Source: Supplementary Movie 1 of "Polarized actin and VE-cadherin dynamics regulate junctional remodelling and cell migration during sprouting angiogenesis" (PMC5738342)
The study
The authors use cultured human umbilical vein endothelial cells (HUVEC), together with rodent retinas and gel sprouting assays, to study cell junctions, the cytoskeleton and cell movement in blood vessel growth.

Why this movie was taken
It is the basic description of the scratch assay. A confluent HUVEC layer was scraped with a 200 µl pipette tip and filmed by phase contrast microscopy. No drug or genetic treatment is mentioned for this movie. There is no fluorescent marker: grey levels are phase contrast only. There is one panel, headed "Cell migration in a scratch assay"; at the start the scraped area is on the left and the cell layer on the right. White arrows and asterisks are overlaid by the authors; the available text does not define them, and their positions differ between the first and last frames. The printed clock (hh:mm) runs from 00:00 to 09:45; the frame interval is not stated. Scale bar 150 µm.

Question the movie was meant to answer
What do cells at the wound edge and cells farther back in the layer do after the scratch, in shape, movement and contact with their neighbours?

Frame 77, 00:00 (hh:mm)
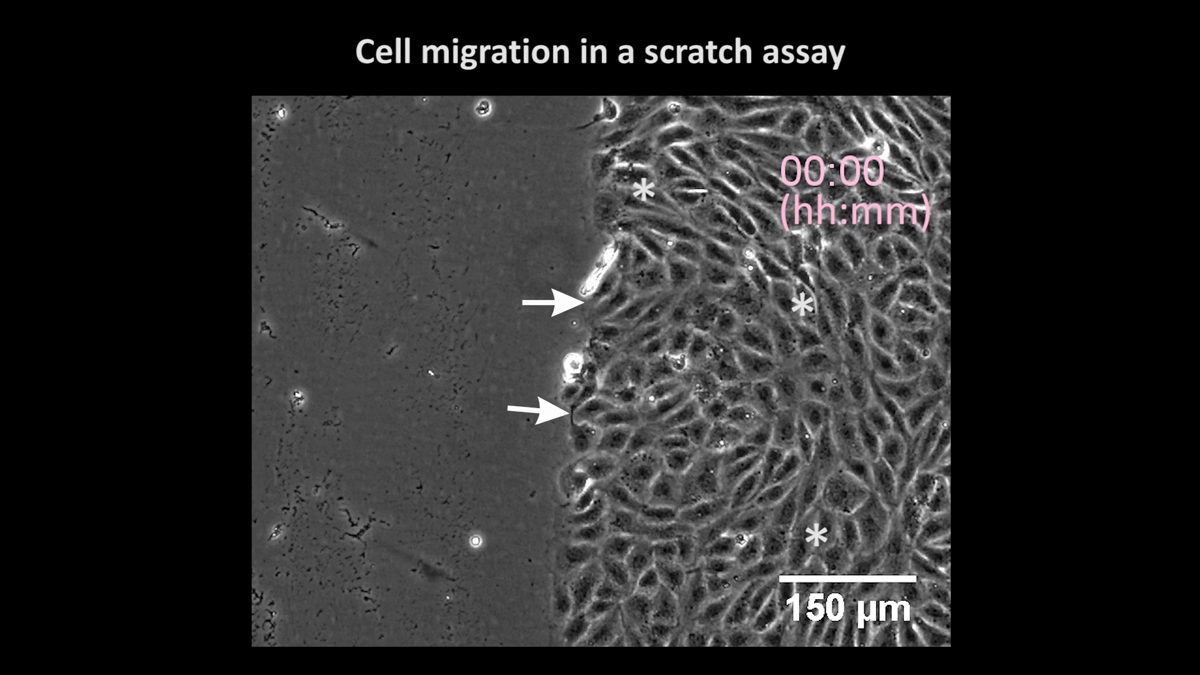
Human umbilical vein endothelial cells form a single flat sheet, as they do lining a vessel. In such sheets, VE-cadherin junctions coupled to actin hold neighbours together, while integrins grip the matrix beneath. Crowding and contact on all sides normally restrain net movement, although confluent endothelial cells still shuffle and remodel their junctions. The scratch removes neighbours from one side only, giving edge cells a free border. From other work, such cells polarise, push out Rac- and Arp2/3-driven lamellipodia and pull on followers through their junctions. The experiment asks how edge cells and those farther back divide this task, and whether they stay connected.

At time zero the sheet is still essentially in its confluent state. Cells behind the edge are tightly packed, polygonal to spindle-shaped, and aligned in local patches rather than uniformly toward the wound. The margin is abrupt, and most edge cells show no broad lamellipodium; a few thin processes there could be early protrusions or remnants of torn contacts. Phase-bright rounded or folded material at the margin is probably cells damaged or detached by the tip. The cleared substrate holds only scattered residue and a few round bodies, so any later occupation should come mainly from this sheet.

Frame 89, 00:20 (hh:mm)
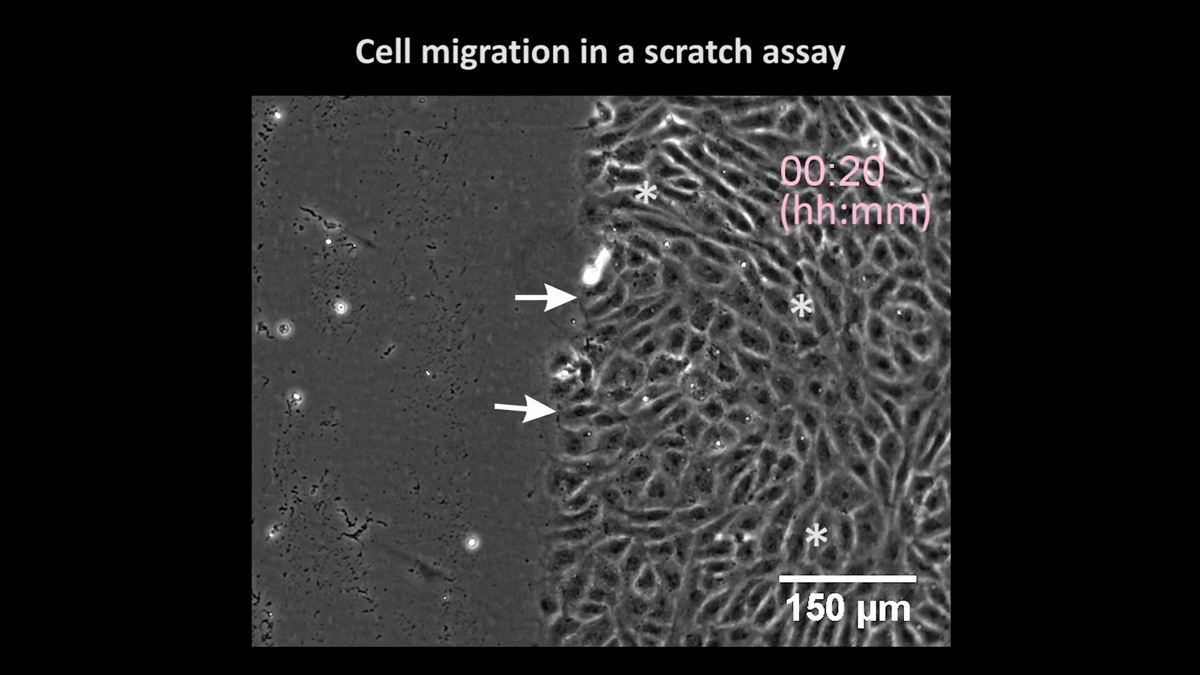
Within 20 minutes the edge cells have begun to spread into the space their lost neighbours occupied. The margin advances roughly 5–11 µm, after allowing for a shift of about 3 µm of the whole field in the same direction, slightly unevenly along its length and without an obvious initial lag. Cells several rows back hardly move once that shift is removed, and keep their packing and local alignment. Movement therefore starts at the free border, before the deeper sheet visibly follows. Early release of compression and flattening of edge cells probably contribute alongside Rac- and Arp2/3-driven protrusion; phase contrast cannot separate them, and broad, well-developed lamellipodia are still scarce. Neighbouring edge cells advance side by side without visible gaps opening between them, consistent with their junctions holding.

One phase-bright rounded clump at the margin flattens into darker, spread material, most of the change coming in the first 5–10 minutes. This revises the first note: some of that material was probably living cells folded back by the tip and now re-attaching. The elongated bright piece nearby only shortens and stays refractile, so it may still be damaged or unattached.

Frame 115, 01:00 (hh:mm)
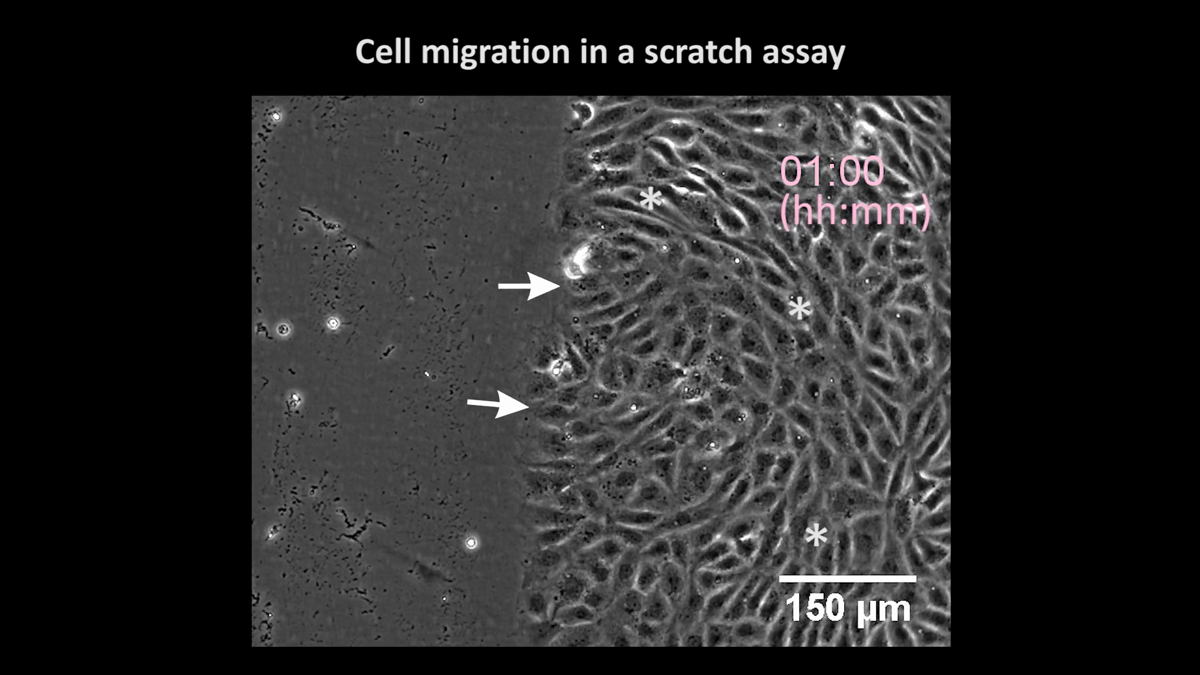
Edge cells keep advancing, covering about 17–30 µm in 40 minutes, at least as fast as in their first 20. Speed that does not fall off makes elastic release or passive flattening less likely as the main cause and favours continuing protrusion and traction, although phase contrast does not resolve the forces. Cells at the margin, especially along its lower half, are now longer and point into the wound, with thin, low-contrast fronts that are probably lamellipodia.

Motion falls off steeply behind the border: cells 50–100 µm back move about 15 µm/h woundward, those 100–150 µm back about 10, and cells deeper in the sheet barely move. Because the front advances ahead of them, the first few rows must take up the difference: their borders look less bright and the cells broader, consistent with spreading and thinning. Neighbours mostly remain in contact; a bright slit among aligned cells behind the upper margin could be a thick cell border or a small gap.

The elongated bright body begins to lose refractility late, while the clump credited earlier with re-attaching remains granular and refractile, so its recovery is uncertain. Both travel with the margin.

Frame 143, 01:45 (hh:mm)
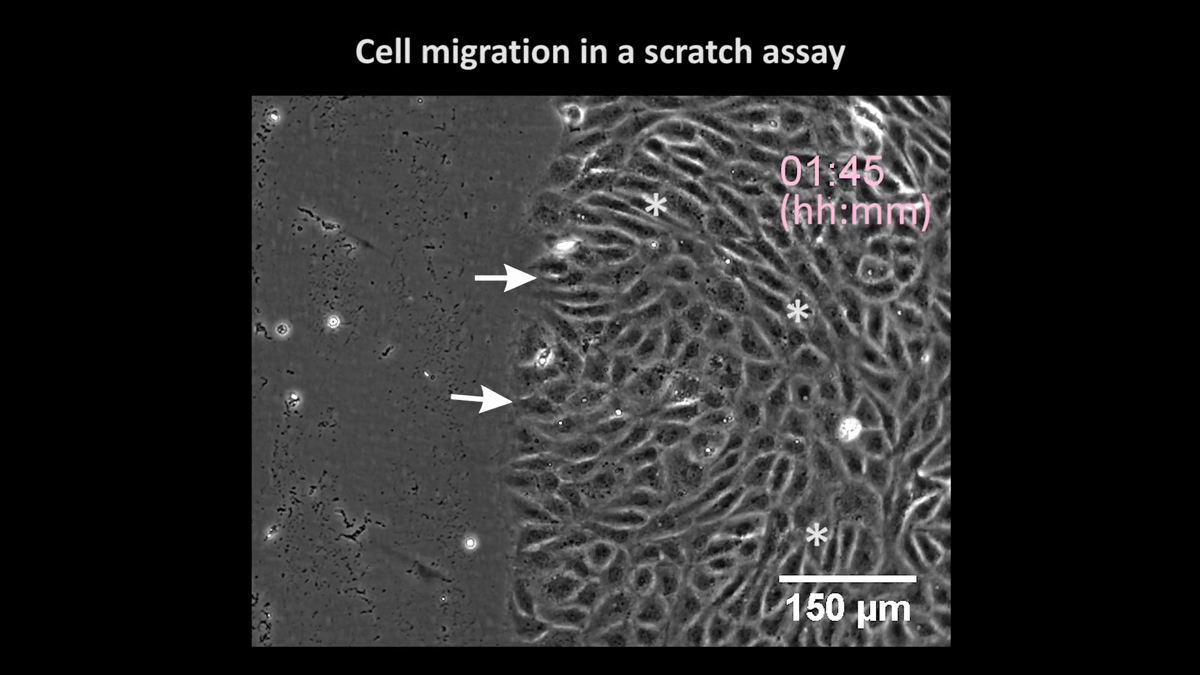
The sheet now moves as a graded unit, with motion reaching well behind the border. Edge cells gain about 13–27 µm in 45 minutes, fastest along the upper margin. Small bright particles apparently riding on cells roughly 60–120 µm back shift about 10–18 µm the same way, while cells around the two deeper asterisks barely move. The arrows seem to follow leading cells; the asterisks lie over cells farther back. This gradient fits followers being drawn forward through intact junctions, or freed to crawl into relaxed space; the movie cannot separate these.

Cells between the arrows lengthen into parallel, wound-directed shapes without obvious breaks between them. The bright slits behind the upper margin fade, favouring thick borders that flattened over persistent gaps. The elongated bright body has shrunk further, with a flatter cell now evident beside it.

Deep in the sheet, one flat cell rounds up between 01:30 and 01:40 with a lobed, blister-like surface, then brightens into a sphere. So abrupt a contraction with probable blebs favours death over entry into mitosis, although neither is proved.

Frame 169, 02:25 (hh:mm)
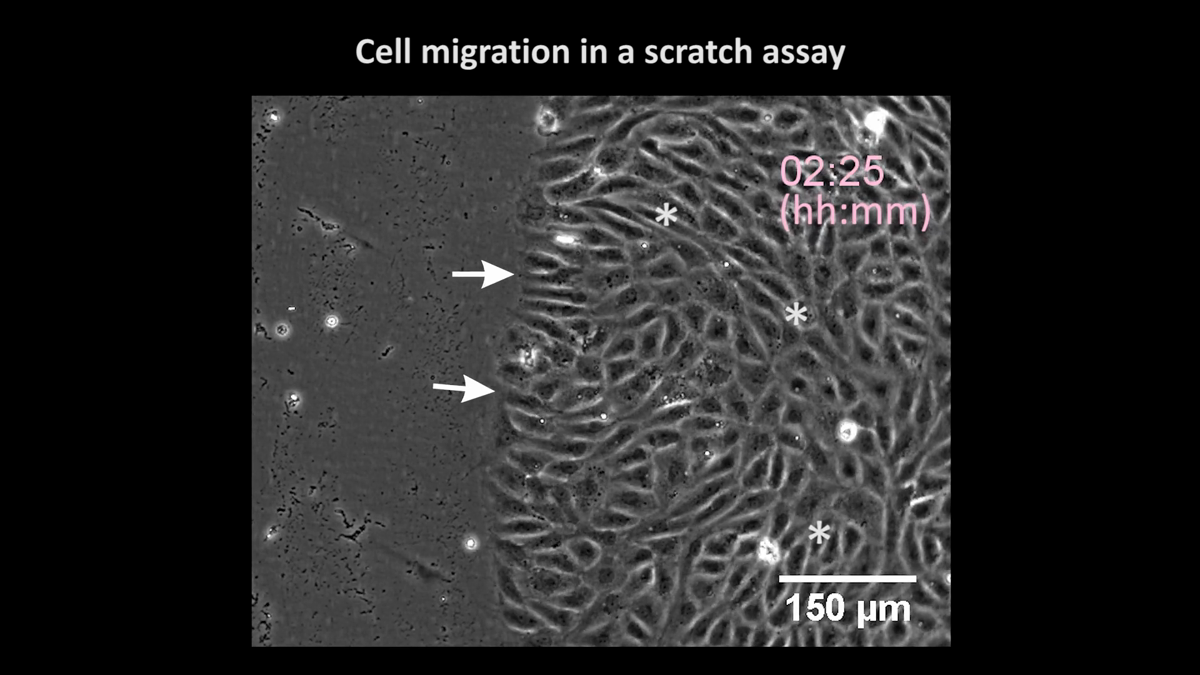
Edge cells keep crawling at roughly 30 µm/h or slightly more: the arrow-marked cells advance about 20–25 µm in 40 minutes, and the lower margin keeps pace. Between the arrows, cells stretch into parallel, wound-pointing shapes with faint, thin fronts, probably lamellipodia, and stay side by side without clear gaps. Particles on cells behind them move about 9–16 µm the same way, so followers still move less than leaders while contact appears to hold.

Followers behind the upper margin move woundward together: the cells beneath and around the uppermost asterisk advance about 9–10 µm, although the label itself drifts about 15 µm back and sideways. That label therefore cannot be read as one cell sliding backward past its neighbours. Cells at the deeper asterisks barely shift. The elongated bright body has stopped following the margin, unlike the granular clump.

The rounded deep cell stays round for 40 minutes without dividing. Another cell near the scale bar becomes bright and lobed after 02:15, as if its surface were blebbing, which favours death, though division is not excluded.

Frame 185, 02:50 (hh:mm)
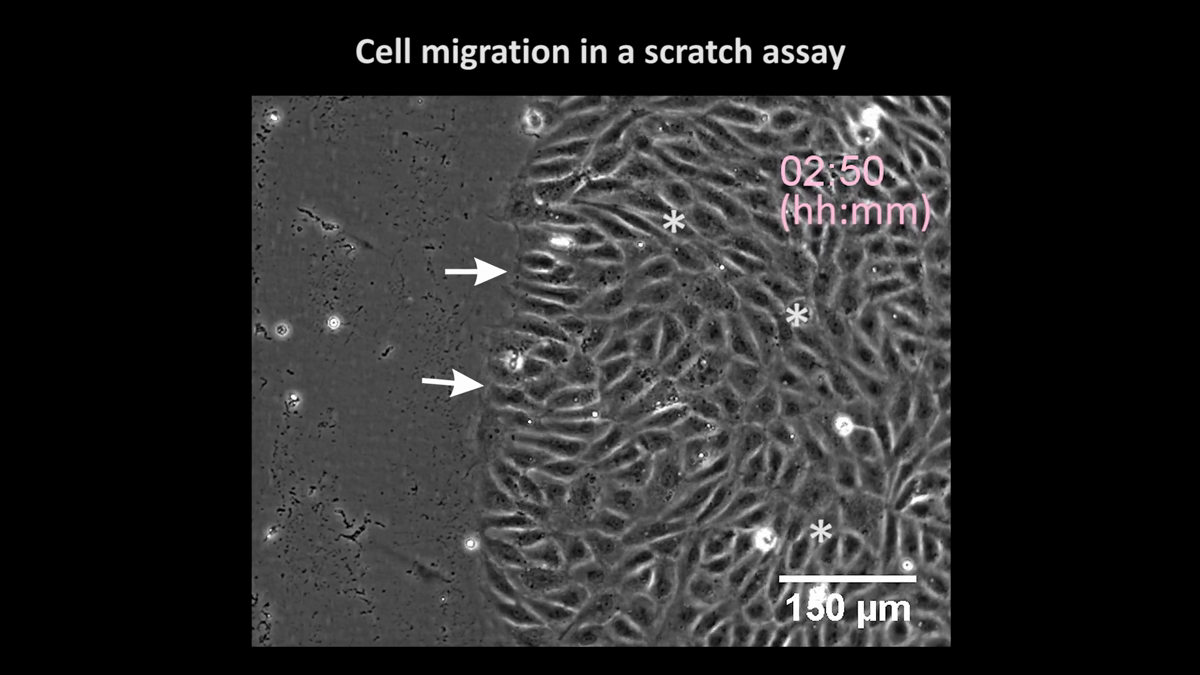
Leading cells keep crawling at about 20–30 µm/h with no burst or pause. The lower arrow-marked cell gains roughly 13 µm in 25 minutes and the upper about 8 µm, so edge cells differ modestly in speed yet still advance as a row. Thin, low-contrast fronts ahead of several cell bodies are probably lamellipodia exerting traction.

Particles riding on cells farther back move about 5–9 µm toward the wound, and the cells beneath the uppermost asterisk move that way too, although the label drifts in the opposite direction. Cells at the deeper asterisks stay almost still. Motion thus still declines with depth, which fits tension or freed space spreading gradually through a connected sheet, with no clear gap opening.

The deep rounded cell is still undivided after about an hour, and the irregular bright one becomes more compact. Another bright body appears near the scale bar by 02:50; rounding for mitosis, death or drifting debris are all possible.

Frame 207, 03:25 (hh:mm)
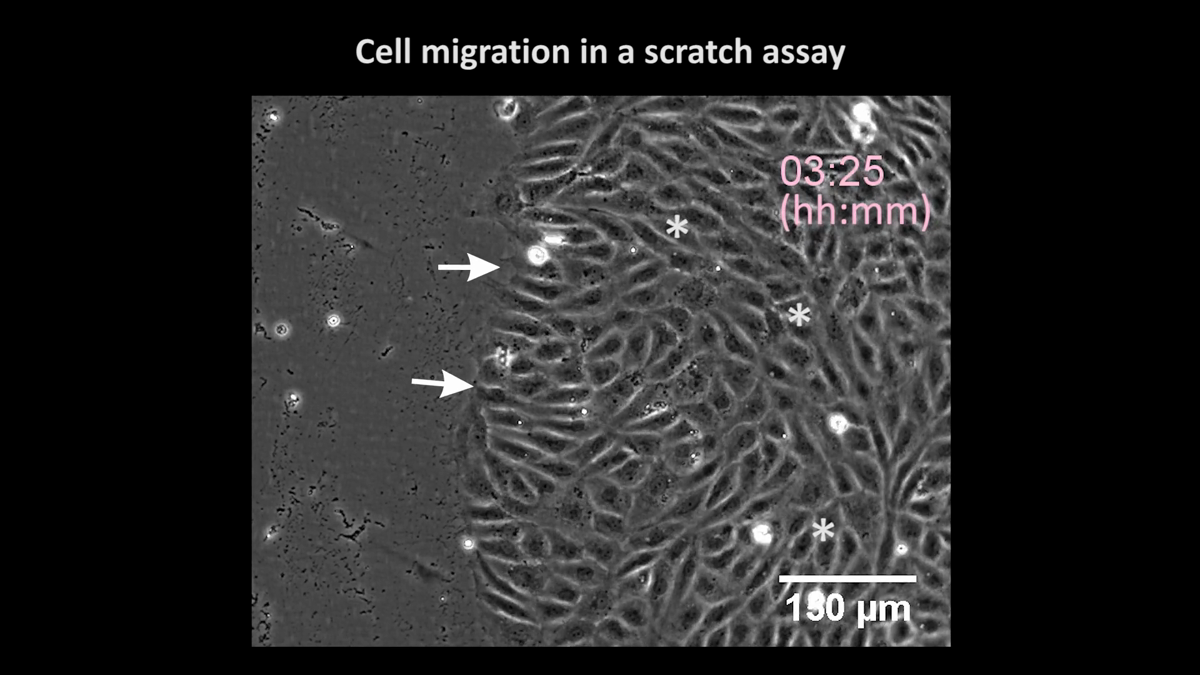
An edge cell beside the upper arrow gives up its flattened, crawling shape. Still elongated at 02:50, it shortens into a refractile oval by 03:00 and a compact sphere by about 03:05, its surface at first covered in bright lobes, probably blebs, and smoother by 03:25. Cortical actomyosin has probably tightened as focal adhesions let go. Such fast collapse with blebbing suggests apoptosis, but endothelial cells can also bleb without dying (PMC5562711), and mitotic rounding is not excluded; no division is visible. Its neighbours keep their wound-directed shapes and no obvious gap opens, so the front does not seem to depend on this one cell.

The row advances more slowly here: both arrow-marked positions gain about 9 µm in 35 minutes, although other stretches move farther. Particles on followers shift about 4–10 µm woundward, while the deeper asterisks barely move, so the gradient persists. The elongated bright body moves woundward again, so its earlier halt was temporary.

The deep cell that rounded first remains undivided after about 100 minutes, which weakens normal mitosis and favours arrest, detachment or death.

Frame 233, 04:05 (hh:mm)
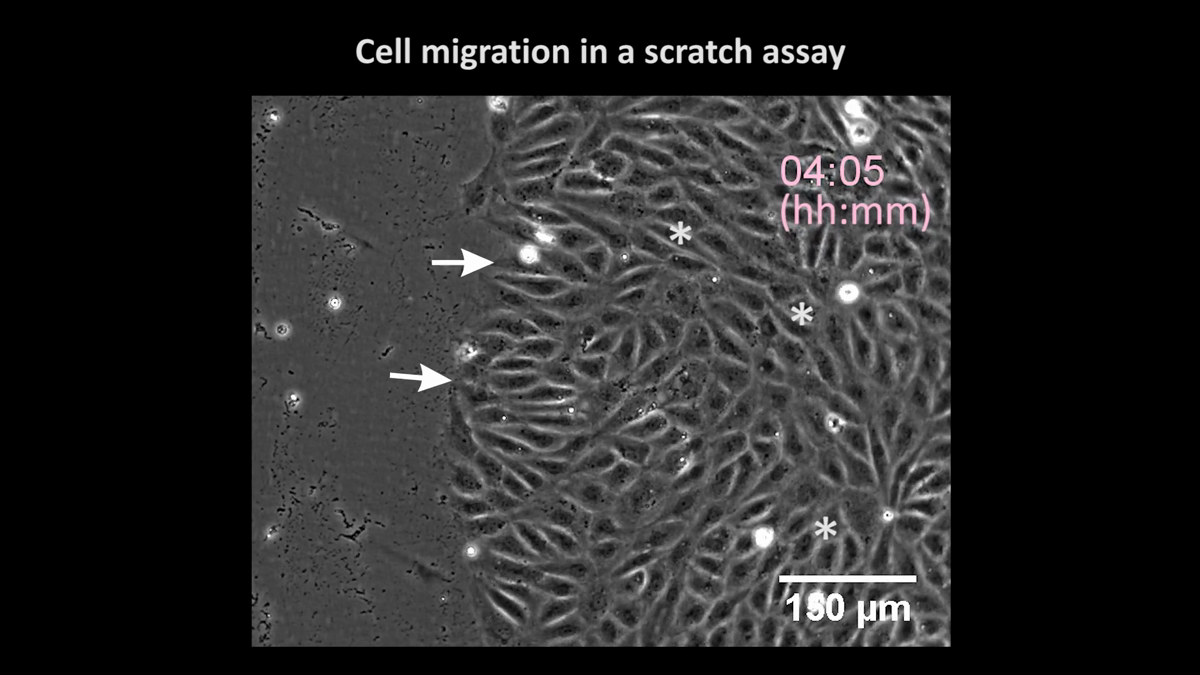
Leaders now advance at clearly different speeds. The lower arrow-marked position gains about 25 µm in 40 minutes, the upper only about 7 µm, while above the upper arrow one edge cell spreads broadly beyond its neighbours, probably on a large lamellipodium. The front is thus becoming more uneven, as local differences in protrusion and traction would produce.

Followers match their local leaders: particles riding behind the lower arrow move about 14–17 µm woundward, and one behind the upper arrow about 8 µm. Deeper asterisks shift only about 3 µm. This fits coupling through junctions, though shared crawling into freed space remains possible, and no clear gap opens.

The round edge cell near the upper arrow is carried forward about 9 µm, still undivided after an hour. Deep in the sheet, a flat granular cell rounds up within about 15 minutes, its surface lobed within the first 5, much as the edge cell did, so death is again likelier than mitosis. Another already-rounded cell loses its brightness and becomes small and irregular after 03:50. No daughter pair is evident, so death or partial re-spreading is likelier than completed division.

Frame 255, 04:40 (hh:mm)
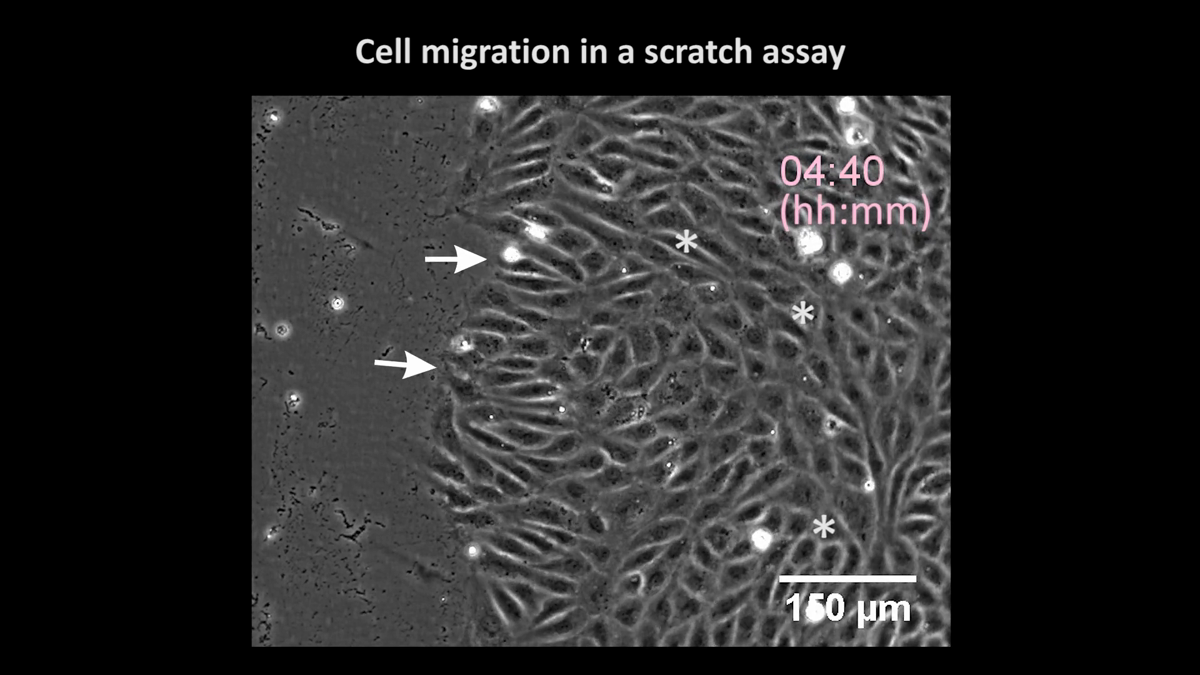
The sheet is now doing two things: its front keeps crawling outward while cells farther back flow in local streams. The lower arrow-marked position gains about 17–22 µm in 35 minutes and the upper about 8 µm. Farther down, edge cells narrow into long, wound-pointing shapes, probably under lamellipodial traction. Particles behind the lower arrow move about 10–14 µm woundward, so followers still trail their leaders without clear gaps.

Around the uppermost asterisk, riding particles shift 9–15 µm mostly parallel to the wound, and the cells beneath the label slide about 9 µm the same way. This suggests a patch streaming together rather than one cell slipping alone. Deep in the sheet, a converging cell cluster becomes a parallel bundle while cells around it move only about 5 µm woundward. A small round body crosses the bundle about 40 µm, far faster than the cells beneath, so it is probably loose on top of them. Such streaming needs junctions that remodel without separating.

The round edge cell moves forward about 18 µm, undivided after 95 minutes, weakening normal mitosis. A lobed bright body appears between 04:30 and 04:35, abruptly enough to suggest a settling detached cell, or death.

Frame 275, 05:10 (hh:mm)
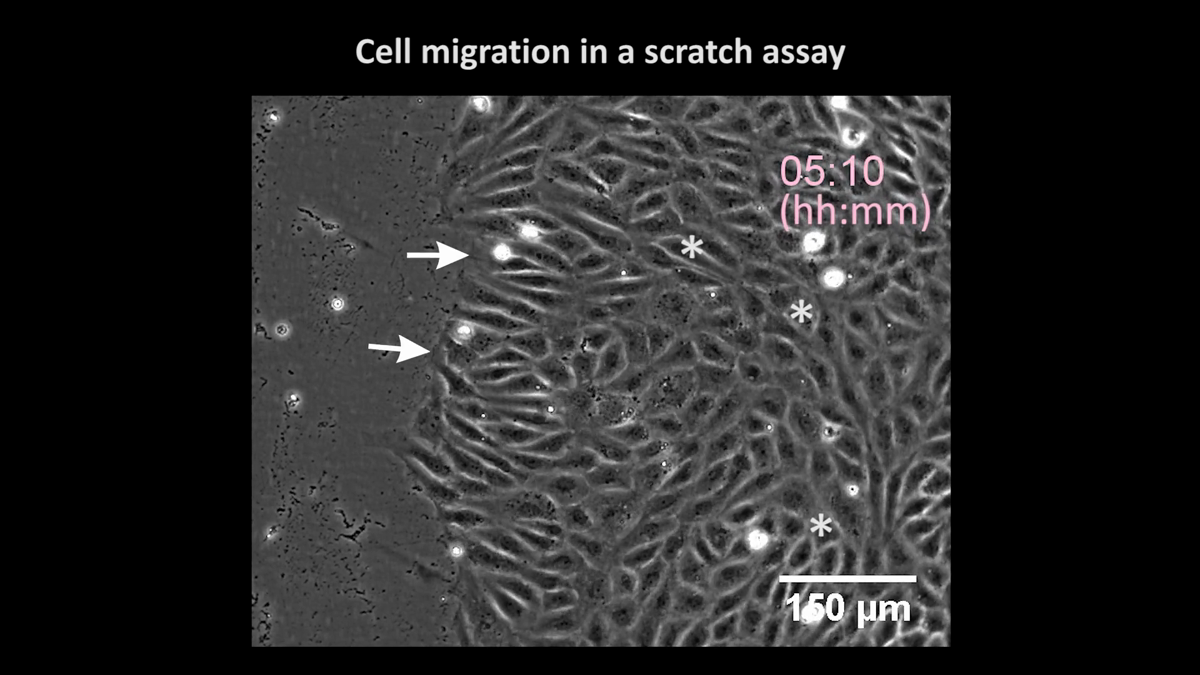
The edge cells now redistribute the lead, so leadership here looks local and changeable. The upper arrow-marked position, slow until now, advances about 20 µm in 30 minutes. The lower one gains only about 7 µm but slides roughly 17 µm along the margin toward it, and the granular clump moves the same way with almost no forward progress. Just below, a cell narrows into a tense-looking spindle beside a broad, thin neighbour, leaving a notch in the margin. Unequal traction between neighbours probably pulls this stretch sideways, while farther down tapered cells push ahead.

Followers behind the lower arrow move about 8–12 µm woundward, so they no longer simply trail that leader. This weakens one-to-one towing and favours junctions sharing force across several cells, or followers crawling themselves. No clear gap opens behind the margin. Cells 50–200 µm back average about 14–15 µm/h woundward, but those beneath the uppermost asterisk only slide a few micrometres along the wound.

The round edge cell is carried about 12 µm forward, undivided after two hours, so arrest, death or poor attachment is likelier than normal mitosis.

